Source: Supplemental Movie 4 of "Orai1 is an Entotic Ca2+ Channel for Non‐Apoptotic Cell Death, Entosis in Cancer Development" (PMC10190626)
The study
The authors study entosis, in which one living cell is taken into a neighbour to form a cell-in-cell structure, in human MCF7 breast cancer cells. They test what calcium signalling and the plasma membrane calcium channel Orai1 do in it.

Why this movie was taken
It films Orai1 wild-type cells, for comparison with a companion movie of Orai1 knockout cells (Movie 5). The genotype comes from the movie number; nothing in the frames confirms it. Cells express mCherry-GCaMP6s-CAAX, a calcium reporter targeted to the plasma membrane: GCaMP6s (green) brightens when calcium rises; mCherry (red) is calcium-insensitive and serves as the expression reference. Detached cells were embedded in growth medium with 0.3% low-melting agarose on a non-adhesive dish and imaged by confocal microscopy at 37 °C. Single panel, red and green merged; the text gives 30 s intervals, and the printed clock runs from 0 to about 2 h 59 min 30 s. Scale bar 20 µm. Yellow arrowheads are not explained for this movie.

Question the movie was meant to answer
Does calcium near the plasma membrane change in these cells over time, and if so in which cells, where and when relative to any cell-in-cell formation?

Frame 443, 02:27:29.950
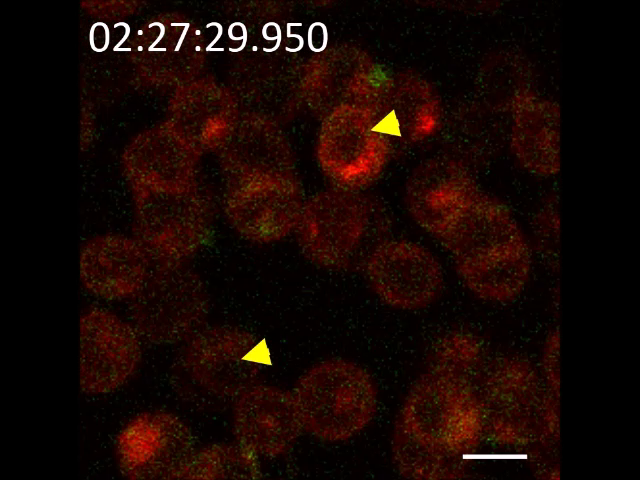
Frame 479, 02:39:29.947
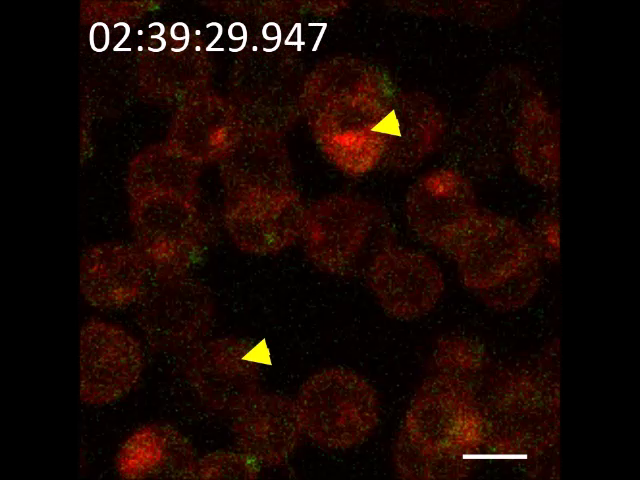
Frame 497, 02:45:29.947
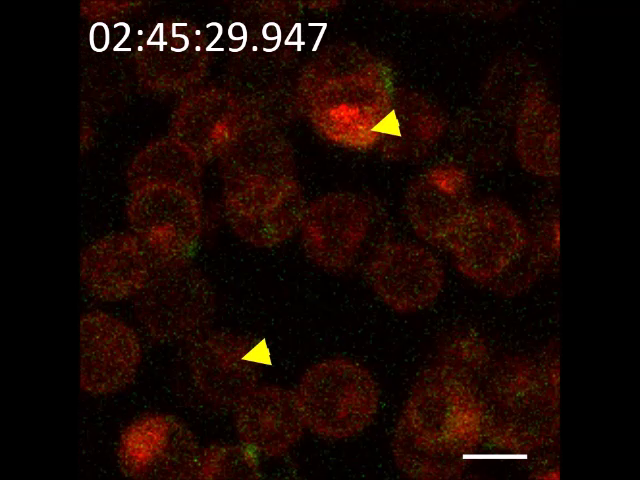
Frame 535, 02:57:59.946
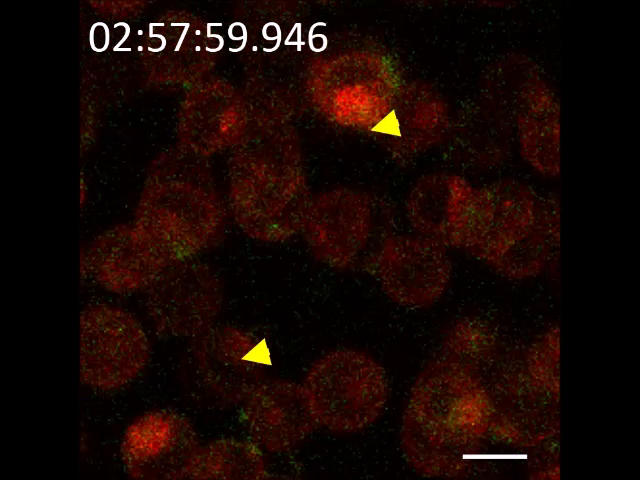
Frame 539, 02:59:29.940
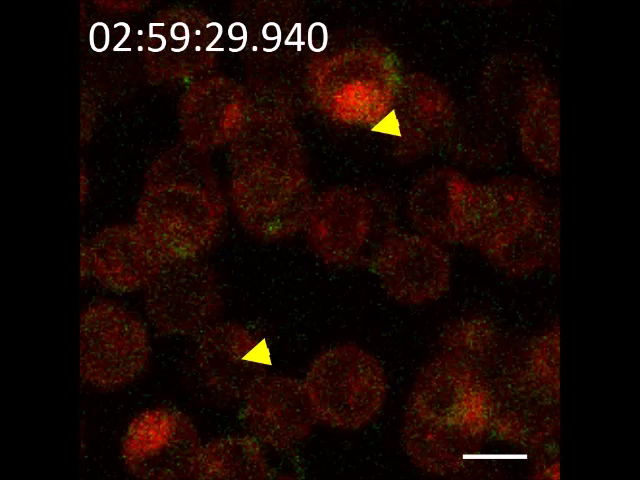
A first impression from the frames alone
Possible sustained, local rear calcium elevation in the invader during entry, after cell-wide pulses have stopped. Seen: from about 02:38 to 02:54 the mover's free end, behind its mCherry-rich mass, looks relatively richer in GCaMP6s than its front or the host cap, and stays so across several sampled images. My notes looked for cell-wide one-image pulses and recorded none here, so a modest local plateau could have been missed. Known: in entosis the invader's actomyosin is concentrated at the rear, and calcium/calmodulin can activate myosin light chain kinase. Inference: calcium signalling may switch from whole-cell pulses to a weaker, polarised signal where contraction is needed. It was judged by eye in a merged image. Compression, thicker cytoplasm or the nearby mCherry-rich mass could give the same look.

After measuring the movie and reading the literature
Greener rear of invading cell: partly reporter rearrangement
In the one breast cancer cell that could be measured while it pushed into its neighbour, the trailing end became and stayed greener; at least half of that change can be explained by a red, sensor-poor inclusion moving away from the rear, and whether the rest is a small lasting calcium rise cannot be decided from this film.

The upper-arrowhead cell pulses calcium through most of the film, then pushes into the cell above it. The first reader thought its free rear end then became locally richer in calcium signal. For this one cell (n=1) the appearance is real. Just inside the rear tip the GCaMP6s/mCherry ratio averages 0.160 between pulses and 0.271 after 161 min, while the front stays at 0.244–0.246. The rear exceeds the front of the same image in 2 of 34 quiet images before and 30 of 38 after. The change is a ramp over about two minutes from 158.5 min, coincides with the rear pulling in, and lasts to the end. The same windows reach 0.70 in the pulse at 147 min; a weaker event occurs at 154.5 min and none later. Other cells do not brighten and red is not saturated.

The cause is not settled, and the decisive controls (a calcium-insensitive green marker, z-stacks, raw channels, a second clean invader) are missing. Before entry the rear held a large mCherry-rich inclusion with little GCaMP signal, which pulls the local ratio to 0.12–0.13; inclusion-free cortex of the same cell rests at about 0.22–0.26. During entry the inclusion's peak moves inward and the tip fills with dense cell body. That alone would account for about half to three quarters of the rise, and the pair's total ratio changes by only about 5%.

Against that reading, a depth-matched outer rim still rises, from 0.226 to 0.268–0.332, while the left flank changes less, and brightness alone lowers the ratio in other cells. So a residual of roughly 11–23% in the main window, and more at the rim, remains. A weak lasting calcium rise would fit; so would uneven resting ratio or overlap with the right neighbour, on whose side the residual is largest.

There is no repeat: 0 of 2 other movies opened, and 0 of 1 other presumed invader here, though none is a clean test.

The paper already reports higher calcium at the invader's distal end as peak amplitude (Fig. 2G, I), and distal Orai1, SEPT2 and pMLC. It describes no sustained rear plateau; Fig. 3F shows a flat baseline after pulses, though one of five traces in Fig. 2E drifts upward. Searches found none in entosis. I judge this a mixture in which rearrangement is the larger, better-supported part and calcium is undecided.

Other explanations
1. A sustained, rear-restricted near-membrane calcium rise added to the rearrangement, about 35%. For: the residual above; steady for about 19 min; starts after the last pulses; fits the paper's late distal Orai1, SEPT2 and pMLC. Against: n=1; small beside pulses (0.3–0.7); the left rear beside the inclusion is 0.20–0.23 in two of three windows; pair total up only about 5%; no insensitive green control.
2. Green autofluorescent material, or overlap with the host or right neighbour, about 12%. For: persistent pure-green patches exist, one on the adjacent host; the residual is strongest towards the right neighbour, and rim edges may include it. Against: the rear green is diffuse and moves with the rear; the right neighbour's ratio looks low in the map.
3. Display, saturation, codec, noise or bleaching, about 3%. Against: front and other cells stay stable, no saturation, consistent across tens of images. A gradual channel-wide change would not give a 2-minute ramp in one region.

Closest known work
PMC10190626 (opened; source, nearest): same cells and reporter, distal-biased calcium in invaders and late distal Orai1/SEPT2/pMLC. What would be left as new is only the duration: a tonic rear elevation rather than transient peaks, unproven here. PMC4091095 (opened, passages): uropod-like actin, blebbing and LPAR2 at the rear of invading cells; no rear calcium result in the passages returned. PMC9102690 (opened, passages): review of rear RhoA and actomyosin; no rear calcium result in the passages returned. PMC8487646 (abstract only): lysosomal calcium activating myosin II at the rear of migrating dendritic cells; related idea, different process. PMC5404835 (abstract only): insulin-secretion sensor whose green and red partners separate in cells; a loose parallel.

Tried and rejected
First rim segmentation (2–9 px from the edge) gave about 0.20 to 0.255 and picked up the right neighbour's edge in some late frames. Matching by red intensity exaggerates the effect (about 1.8x), because bright red means inclusion before entry but cell body after. A claim that inclusion removal explains most of the rise was narrowed after the depth-matched rim test to about half to three quarters. Movie 3's resting ratio (distal 0.132, contact 0.100) covers only 5 min; it is a mild resting bias of the kind expected under either reading. Profiles of other presumed invaders were noisy or inclusion-filled. In about five images (146.5–148 min) tip tracking jumped and the rear window missed the inclusion; three of them supply the 0.22 inclusion-free rear value, so that value is weak.

